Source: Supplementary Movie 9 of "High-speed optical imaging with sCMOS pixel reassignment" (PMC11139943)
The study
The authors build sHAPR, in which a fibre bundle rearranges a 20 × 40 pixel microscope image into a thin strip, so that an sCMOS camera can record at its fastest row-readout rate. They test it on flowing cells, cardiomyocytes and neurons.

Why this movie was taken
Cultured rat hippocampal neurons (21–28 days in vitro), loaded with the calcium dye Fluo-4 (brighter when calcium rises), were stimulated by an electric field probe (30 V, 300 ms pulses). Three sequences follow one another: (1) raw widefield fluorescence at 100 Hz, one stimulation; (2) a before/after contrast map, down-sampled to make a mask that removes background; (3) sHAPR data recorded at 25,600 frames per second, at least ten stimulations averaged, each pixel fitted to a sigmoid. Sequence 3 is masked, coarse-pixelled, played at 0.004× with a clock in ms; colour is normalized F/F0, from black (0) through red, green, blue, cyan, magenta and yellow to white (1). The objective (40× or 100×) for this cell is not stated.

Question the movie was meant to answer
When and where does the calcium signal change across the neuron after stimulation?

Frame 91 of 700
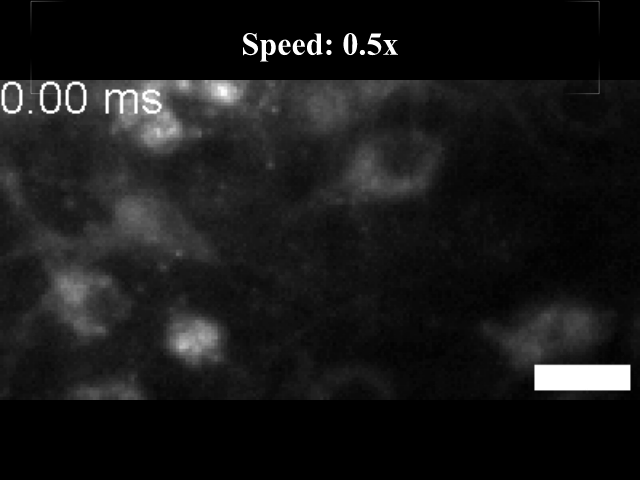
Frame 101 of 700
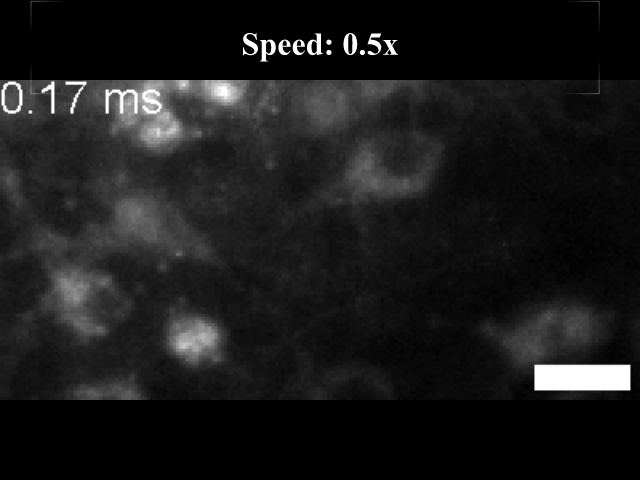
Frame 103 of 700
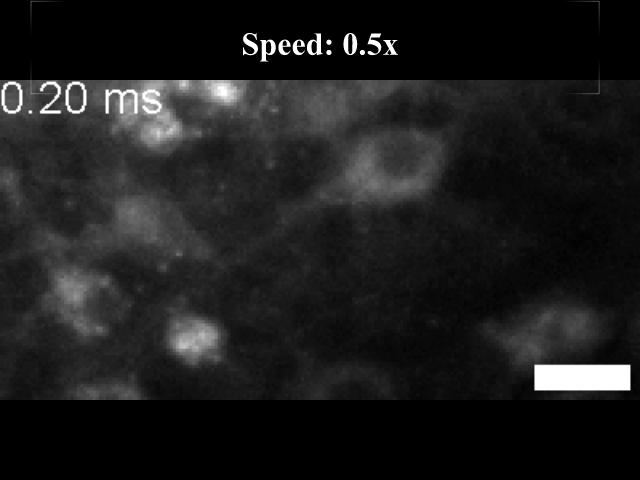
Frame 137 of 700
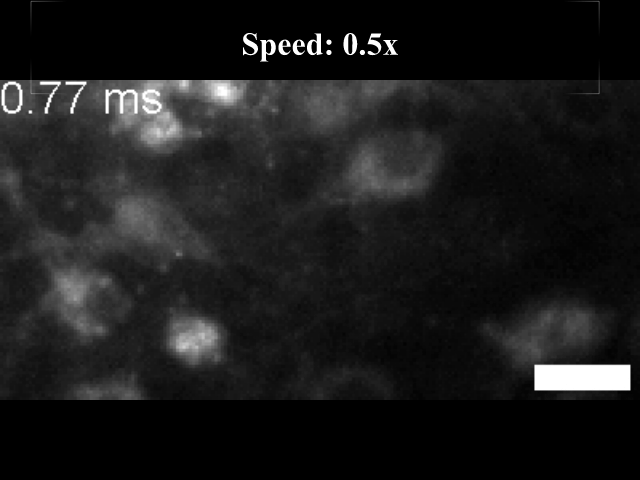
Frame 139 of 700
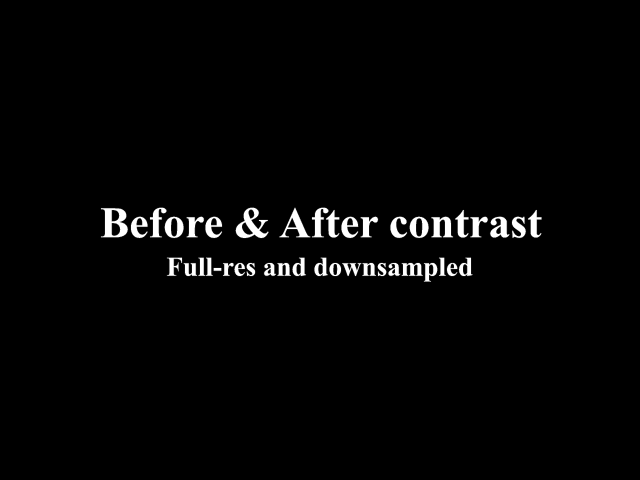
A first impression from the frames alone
The probable nucleus keeps its calcium after the cytoplasm has cleared. Seen: the rim and long process lose half their rise within about 0.1 s and most of it by 0.77 s. The round central region creeps up until about 0.37 s and still holds about two thirds of its peak when the recording ends. Steady compact cells argue against bleaching. Known: nuclear calcium in hippocampal neurons lags cytoplasmic calcium and controls gene expression. Inference: one brief pulse may leave a longer calcium signal in the nucleus. Slow diffusion, nuclear buffering by Fluo-4, or dye and calcium in perinuclear organelles could all contribute. The background asks only about the rise, so this recovery pattern is unexplained there.

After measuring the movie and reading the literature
A neuron's core stays bright after rim fades
After one electrical pulse, a 10-micrometre core of this nerve cell body, probably the nucleus, stays bright with calcium dye for over half a second while the surrounding cytoplasm loses most of its rise; in a fourth movie the core also outlasted the rim in 34 of 36 cell-body responses.

No nuclear stain, thin section or second dye exists in these movies, so the compartment and the cause cannot be tested here. What can be measured is where and how long the signal lasts.

In Neuron 2, one pulse brightens the whole cell. After lamp correction with three steady cells, the rim jumps by 19.7 counts, halves within 0.1 s and keeps 12% at the end. The centre jumps to 17.1, creeps to about 21.4 and keeps 66%. Because that disc was placed where the glow is strongest, I repeated the test with zones taken only from the resting image and early response. The palest part of the soma interior keeps 0.63 and the brightest 0.26. The observation stands in this one cell, somewhat smaller; 'cleared' is too strong.

In Movie 6, with cell bodies and zones chosen from the onset alone, the core keeps more than the rim in 34 of 36 responses from about 10 positions. It peaks later in 30, together in 6 and earlier in none. The two exceptions come from a spot that may not be one soma and from a crowded cluster. In selected cells the glow is nearly gone by 1.2–1.4 s, so this is a delay, not a lasting state.

The other two close-up cells are less tidy. Neuron 1's core is still rising at the end with three of four lamp references, but one reverses it, and the slow zone is the brightest resting part, not a dim hole. Neuron 3 shows the expected direction weakly, with a size that depends on the lamp reference.

The likeliest reading in Neuron 2 is the nucleus, since the glow fills a dim hole about 10 µm wide. The likeliest cause, inferred, is that calcium enters and leaves the nucleus passively while Fluo-4 slows it further. A model shows this is sufficient, but cannot measure a barrier. Deep cytoplasm that clears slowly remains a real rival, strengthened by Neuron 1. Active release from stores and effects on genes are untested.

The source paper plots the late central rise (Fig. 4d). Its pipeline figure S7 and methods stop before 50 ms, so recovery by zone is not reported. Late nuclear rise in hippocampal neurons is published (PMC9795003), and slower nuclear decay is published in heart cells (PMC6373492). A Fluo-4 study saw synchronous signals at 0.6 Hz and no barrier in uncaging (PMC1950097). What is left is a hippocampal, field-stimulated case of a known pattern.

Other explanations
(1) Bleaching, lamp, xy drift: about 2% for Neuron 2 and Movie 6; steady neighbours, zero shift. Axial shift not tested. Lamp reference choice does matter for Neurons 1 and 3. (2) Deep cytoplasm: thickest part of the soma clears slowly, without a nuclear boundary: about 18%. For: Neuron 1's slow core is its brightest part. Against: in Neuron 2 the palest interior (0.63) outlasts the brightest (0.26). (3) Different Fluo-4 affinity or concentration in the nucleus: likely contributor (about 50%), unlikely the whole; PMC6373492 states that slower nuclear decay persists after calibration in heart cells (citing another study). Untested here. (4) Active store release: about 10%, untested; PMC9795003 reports unchanged soma amplitude with caffeine after 15 pulses. (5) Dye in perinuclear organelles: about 5%; the glow fills the hole, not the granular ring. (6) Dye saturation flattening the centre: not excluded; display saturation is excluded (centre about 56 of 255).

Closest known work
Nearest in cell type, PMC9795003 (opened): cultured rat hippocampal neurons, Fura-2, 30 Hz, field stimulation; nuclear rise comes last. Differs: trains of pulses; no nuclear decay figure in the passages read. Nearest in result, PMC6373492 (opened): rat heart cells, Fluo-4 line scans; electrically evoked nuclear transients are delayed and decay more slowly (tau 773 against 416 ms before isoprenaline), attributed mainly to passive diffusion through pores. Differs: cell type, confocal. PMC1950097 (opened): hippocampal neurons, Fluo-4, Hoechst; nuclear and cytosolic transients 'virtually synchronous' at 0.6 Hz and no barrier in uncaging up to 11.6 Hz. Its 0.6 Hz activity data cannot resolve a sub-second difference; its uncaging result does count against a strong envelope barrier. What is left as new: the slower central recovery in field-stimulated hippocampal neurons, if the zone is nuclear. Older neuron papers cited there were not opened and may already show it.

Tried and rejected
Lamp flicker, drift and display saturation as causes in Neuron 2. Circular choice of zone: it inflated my first numbers but did not create the effect in Neuron 2 or Movie 6; it did largely carry the strength of the Neuron 3 result. Separating pore-limited from diffusion-limited exchange failed: many parameters fit, and the radial profile is blurred. Proposed Movie 6 non-responders were saturated or partly responded, so Movie 6 has no clean negative control. The uncorrected Neuron 3 trace is dominated by lamp changes (late core 0.15, rim 0.08, brightest quarter 0.00). Movie 9's third sequence is a fitted monotonic sigmoid and cannot show decay. Ten searches were made or nearly so; finding no single-pulse nuclear decay paper in neurons is weak evidence of absence.

